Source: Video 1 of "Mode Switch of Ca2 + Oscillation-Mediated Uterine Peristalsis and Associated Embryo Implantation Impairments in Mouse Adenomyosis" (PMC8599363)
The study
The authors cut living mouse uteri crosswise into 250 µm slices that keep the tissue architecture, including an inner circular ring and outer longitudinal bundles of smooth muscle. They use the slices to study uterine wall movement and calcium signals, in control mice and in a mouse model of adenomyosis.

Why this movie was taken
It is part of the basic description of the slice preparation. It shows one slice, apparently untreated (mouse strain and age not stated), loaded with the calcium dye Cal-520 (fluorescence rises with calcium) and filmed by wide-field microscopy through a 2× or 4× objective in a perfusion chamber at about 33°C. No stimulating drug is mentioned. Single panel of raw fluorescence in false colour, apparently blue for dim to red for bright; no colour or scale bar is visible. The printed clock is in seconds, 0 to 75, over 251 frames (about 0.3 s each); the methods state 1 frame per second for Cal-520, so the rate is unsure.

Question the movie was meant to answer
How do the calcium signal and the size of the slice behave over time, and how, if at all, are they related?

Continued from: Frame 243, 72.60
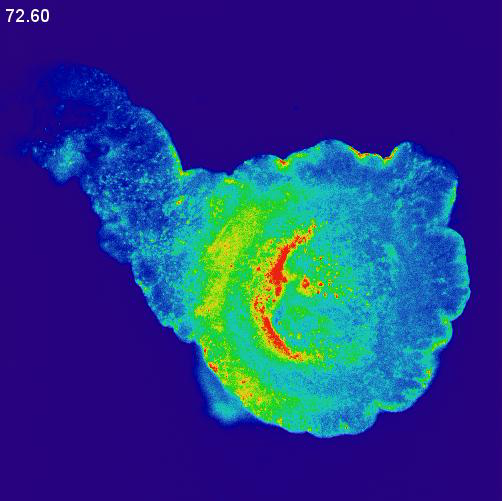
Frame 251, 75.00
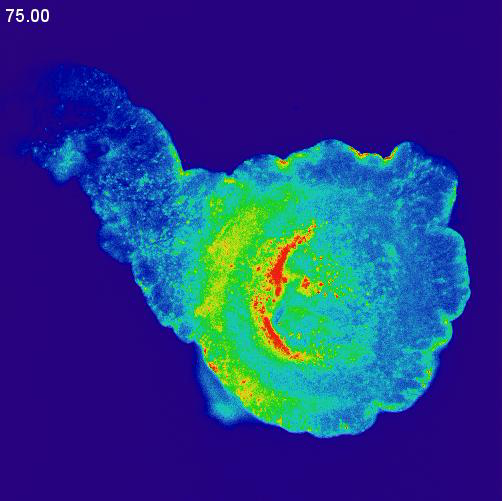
The uterine muscle is still at rest as the movie ends, about 50 s after firing in the wall stopped, and the lone calcium signal at the base of the mesometrium is dying out. That Cal-520 spot holds until about 74.40, has faded to well under half of its rise by 75.00, and recruited neither the neighbouring strands nor the ring. Like its earlier appearance it was a local transient of about 4-5 s, probably cleared by the cells' own pumps, and not the start of a fifth burst; the cell type remains unknown. The ring and longitudinal lobes stay quiet, the slice has regained about 99% of its resting area, and the small dark gap beside the crescent, perhaps lumen, has reopened, as in relaxed tissue.

Across the movie, each spread of calcium through the ring was followed within about 0.3 s by wall shortening. Relaxation turned on within about 0.3-1 s of calcium's fall but took tens of seconds to finish. This order fits excitation-contraction coupling, but it comes from one spontaneous episode in one slice. Blocking L-type channels would test causation, and all delays would be roughly threefold longer at 1 frame per second.

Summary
Uterine smooth muscle in this slice fires without any stated drug, contracts, then rests. From other work, depolarization opens L-type channels, gap junctions spread excitation, and calcium-calmodulin drives myosin to shorten the muscle.

Cal-520 is quiet until about clock 5.4, starts in the inner mesometrial arc at 5.7 and closes round the circular ring by 6.0. The mesometrial arc holds a plateau until about 11.4. Three further rises begin near 12.3, 15.6-15.9 and 21.0, recruiting parts of the longitudinal layer. All four bursts send signal into the mesometrium, the last three by the same narrow oblique strand at its base, probably a muscle bundle.

The slice (without the ligament) shrinks to about 92.7% of its resting area by 14, partly relaxes to about 94.5% and re-tightens with each later burst. Firing in the wall stops around 24.6. Calcium mostly collapses within about 3 s, but relaxation is slow: about 95% of resting area at 30, half recovered only near 36, and 99% at 75. Apart from one tiny group of cells at the ligament's base, which fires alone at 39-43 and again at 70-75, the muscle stays quiet.

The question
The movie answers this largely. Calcium rises as a cluster of four bursts, then returns near baseline, while the slice loses about 7% of its area and recovers. The two are linked but differ in speed. Area first falls at 6.0, one frame after the ring signal starts; in the third and fourth bursts it falls from 16.5 and 21.9, about 0.3 s after the ring closes. It turns back within about 0.3-1 s of the arc's calcium fall, yet takes tens of seconds to recover. Size therefore integrates the bursts: the gaps between them are too short for more than a quarter of the lost area to return. Shape also changes: the ligament base, upper lobes and lower rim draw in, while the opposite edge hardly shortens.

This supports calcium driving contraction but does not prove it: one episode, no blocker, and compaction can raise raw fluorescence. The delays also depend on the uncertain frame rate.

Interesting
1. The start site moves. The first two bursts appear first on the mesometrial side, the third and fourth in the upper ring, while the mesometrial arc always ends with the strongest and longest signal. Initiation and strongest response may therefore be separate properties, in line with reports that uterine action potentials start from many sites (PMC13134432). The order is clear, but a source could lie outside the slice plane. Faster imaging of many slices with gap-junction blockers could test this.

2. The same oblique strand in the ligament lights up late in the second, third and fourth bursts, peaking near 14.4, 19.2 and 24.6, after the outer arc is recruited. This suggests a fixed narrow route with a conduction delay. The third wave also reaches strands along the upper edge, so a threshold or refractory period may set how far each wave goes. I am sure of the order, but not of the cell type. Smooth-muscle staining and cutting the junction could test it.

3. A few cells at the ligament's base fire alone twice, about 31 s apart and for 4-5 s each, without recruiting the wall. They could be weakly coupled pacemaker-like muscle, or a vessel or interstitial cell. The events are clear, but two are too few to prove a rhythm. Longer recordings and cell-type markers would help.

4. Relaxation far outlasts the calcium fall, and the small gap in the endometrium reopens only after about 60. Slow crossbridge detachment, residual calcium below what raw fluorescence shows, or passive recoil could explain it. Tracking tissue strain with and without a myosin inhibitor would help separate these.

